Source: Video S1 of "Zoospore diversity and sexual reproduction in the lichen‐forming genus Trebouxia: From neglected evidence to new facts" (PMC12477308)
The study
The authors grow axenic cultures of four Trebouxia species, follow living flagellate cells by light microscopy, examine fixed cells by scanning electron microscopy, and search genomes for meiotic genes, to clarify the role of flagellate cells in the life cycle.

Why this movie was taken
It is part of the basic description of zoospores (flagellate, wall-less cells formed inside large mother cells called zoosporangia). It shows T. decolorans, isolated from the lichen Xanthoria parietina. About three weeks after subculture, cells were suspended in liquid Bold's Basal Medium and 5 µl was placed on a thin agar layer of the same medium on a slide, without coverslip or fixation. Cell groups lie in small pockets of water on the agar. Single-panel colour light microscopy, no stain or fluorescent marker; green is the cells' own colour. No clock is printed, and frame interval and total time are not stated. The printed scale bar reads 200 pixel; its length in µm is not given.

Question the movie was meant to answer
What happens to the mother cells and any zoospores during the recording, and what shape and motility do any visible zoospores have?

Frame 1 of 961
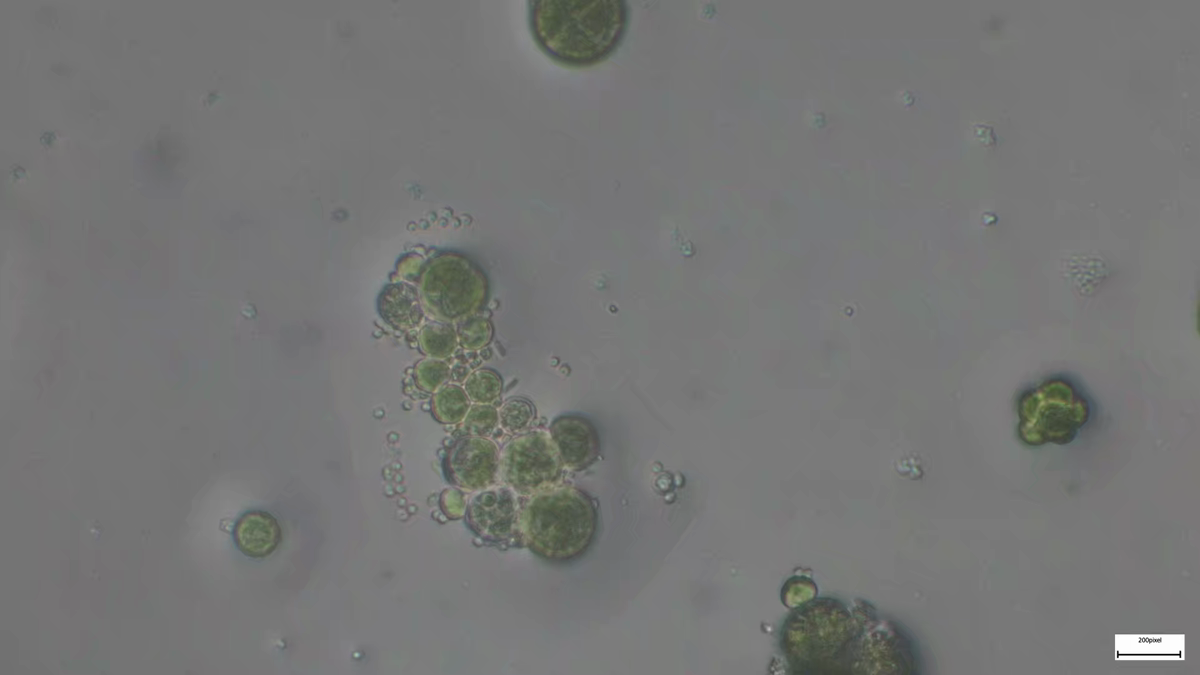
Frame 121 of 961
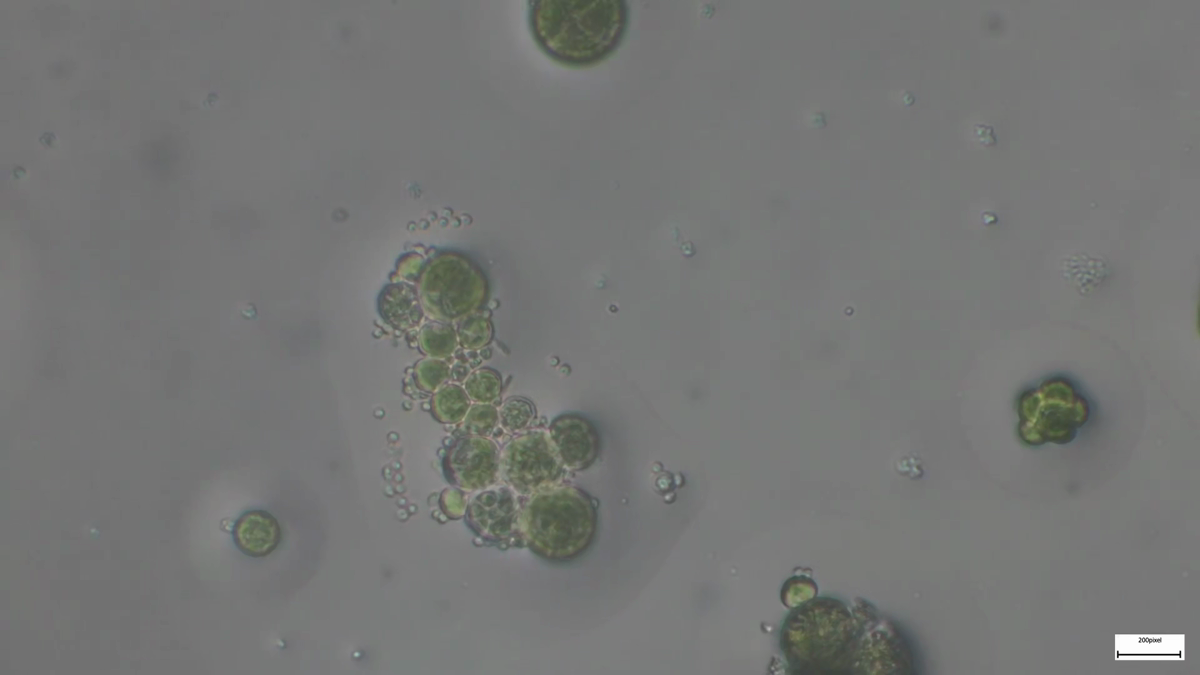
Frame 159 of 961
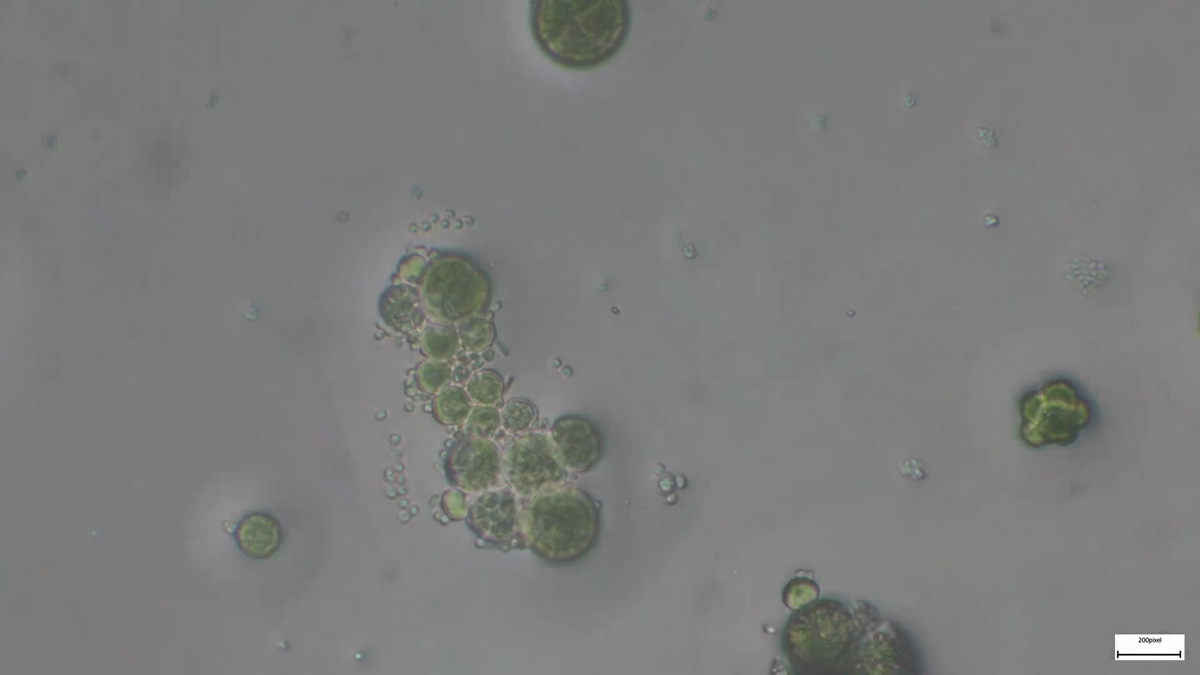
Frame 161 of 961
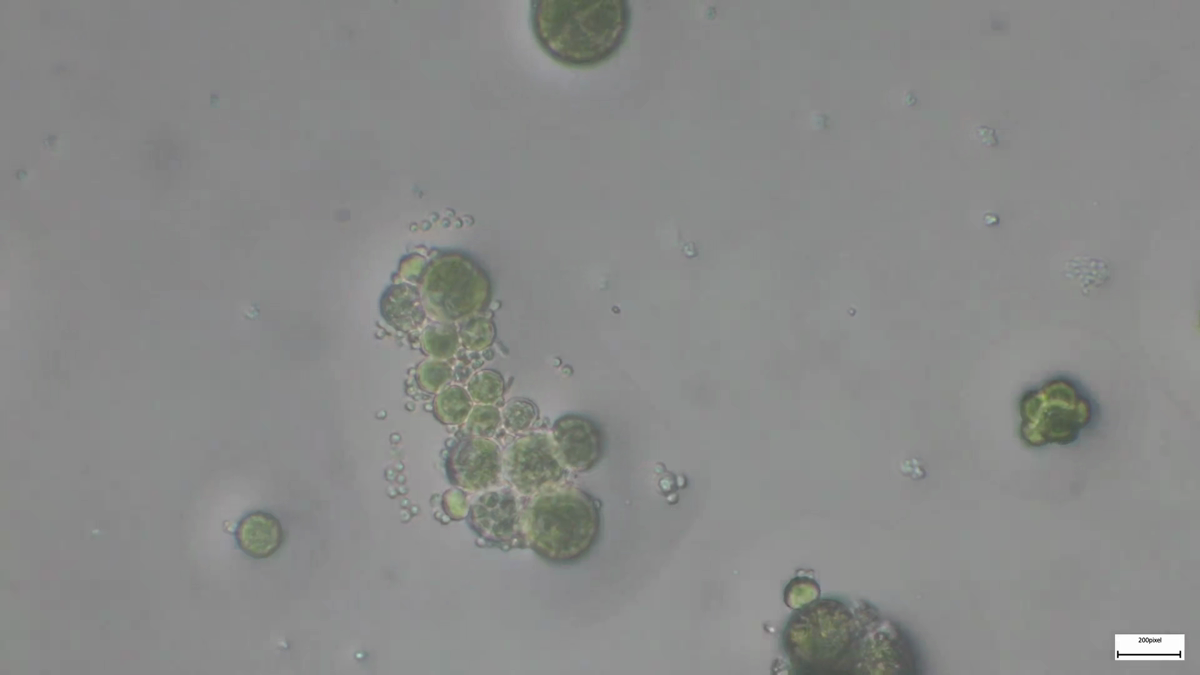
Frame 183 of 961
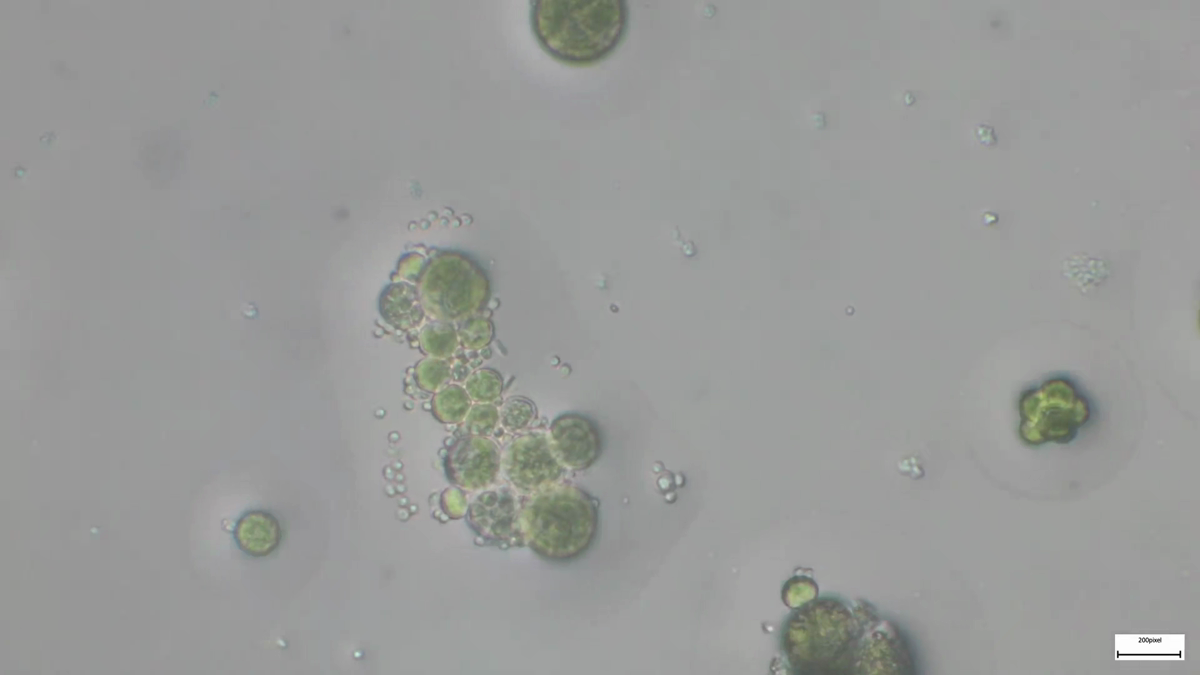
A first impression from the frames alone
The sac may be a half-completed extrusion that stalled for about a third of the movie and then resumed. The body that later acts as a release sac is already present, green and nearly as large as its neighbour at frame 1, and changes little until about 361. It then mottles and enlarges while the granular cell pales. If it is the same sac throughout, release is not one continuous event: extrusion began before recording, paused, then restarted. A pause would imply a second trigger, such as envelope softening, completed daughter separation or gained motility. The alternative is that it was a separate neighbouring sporangium. The reciprocal loss and gain, and the absence of a residual wall after the burst, argue against that but do not exclude it.

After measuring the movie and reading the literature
Alga's spore sac slows but never stops
In one recording of a lichen alga, the green body beside the mother cell is a half-emerged packet of spores, as the authors show, and its apparent pause looks like a slow phase of outflow, because cell contents keep moving while the outline barely changes.

When this Trebouxia movie opens, a green body already sits against a granular mother cell. It later swells, the mother empties, and the body bursts into zoospores. The first reader proposed a half-finished extrusion that stalled and then restarted.

The half-finished extrusion is right and already published. One body is followed from frame 1 to its burst near 673; the mother's contents converge on it, and it leaves no wall of its own. Fig. 1A labels this very pair as mother cell and zoospores in release, and the text describes dense clusters in a gelatinous sheath leaving through a crack.

The stall is not shown, but a slow phase probably is. What speaks for a pause: the sac outline is flat over frames 1-141, flow inside the sac slows across that window from 0.41 to 0.24 px per 10 frames, and a smooth exponential fitted to frames 251-591 predicts a smaller early sac than is seen. That last comparison crosses a change of light and focus at 145-245, so it is weak either way. What speaks against a full stop: in 13 of 13 windows over frames 3-139 the mother's contents drift towards the sac at 0.11 px per 10 frames, while 4 of 4 control cells stay at or below 0.015; a known 0.30 px shift reads as 0.31. And from 251 to 361, inside the claimed stall, the sac grows 6% while the control shrinks 2%. Motion is what was measured; passage through an opening was not.

Video S3, same species but the rounder zoospore type, is the only movie opened that shows the bulge from its start. It appears at frame 78, pops out at 8-9 px per 10 frames, slows to about 2.4, then accelerates to about 12 before bursting near 183. Its coloured area is nearly flat for a while, but its edge never stops. S2 opens with the sac already formed and S4 is too crowded.

So the count is one sac here and one in S3. Both fit an outflow that slows without stopping and then speeds up; the second trigger is untested, and nothing here needs one. Softening of the envelope, finishing of daughter cells or onset of swimming could each set the pace, and none was tested. By eye the figure panels match roughly frames 655 and 900-961, which at 15 s implies about 20 frames per second and a flat period of about 7 s; this is inference, as there is no clock.

Left as new is only a possible three-phase rhythm of release, from two recordings, found in none of the passages read. It needs many sporangia filmed from before the bulge, without touching focus.

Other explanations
(1) True stall, then restart by a second trigger, about 15%. For: flat outline 1-141; slowing sac flow; early level above the exponential back-extrapolation. Against: steady mother flow; S3 slows but does not stop. (2) Plain accelerating growth with no separate slow phase, about 10%. For: an exponential fits 251-591 better than a hinge (SSE 0.031 against 0.053), though neighbouring frames are not independent. Against: its failed extrapolation, and S3's fast first pop. (3) The apparent plateau comes from the light and focus change, about 3%. Against: 1-141 precedes it. (4) Separate neighbouring sporangium, about 2%. For: bright line between the bodies early on. Against: continuous tracking, contents converging on the junction, no residual wall, authors' labels. Wriggling or circulation inside the sac is not excluded as the source of early sac flow; it does not explain the mother's drift.

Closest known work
Nearest opened: PMC12477308 (source): same sac, same mechanism, no kinetics; left over is only the slow phase between first emergence and final acceleration. PMC12835649 (opened, keyword passages; Bio-protocol of the same slide method): advises over 25 frames per second; nothing on a pause in those passages. PMC9405249 (opened, keyword passages; Trebouxia lynnae): zoospores inside zoosporangia by TEM, no release kinetics in those passages. Skaloud et al. 2015 (Asterochloris) and Famintzin & Baranietzky 1867 are cited by the source for the sheath; not opened. PMC12691653 (Actinoplanes bacteria, abstract only): sporangia swell before bursting, a distant analogy.

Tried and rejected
First version of this report read S1 as simple accelerating growth, slow then fast; the failed back-extrapolation and S3's fast-slow-fast edge made me narrow that. S3 colour-area curves are nearly flat over frames 99-117 at two of three thresholds, which favours a pause; the edge still advances there at 2.4-3.1 px per 10 frames. A third S3 ray (0 deg) first follows the retreating mother, so its negative early rates are not sac rates. Projected green as a measure of transfer: stepwise jumps in controls, used only for the mother's large loss. Edges across frames 145-245 and after about 655: rejected. First zoom was on the wrong cell (x 557, y 525), later used as control. S4 too crowded. Searches for two-phase release in algae gave mostly oomycetes and bacteria.

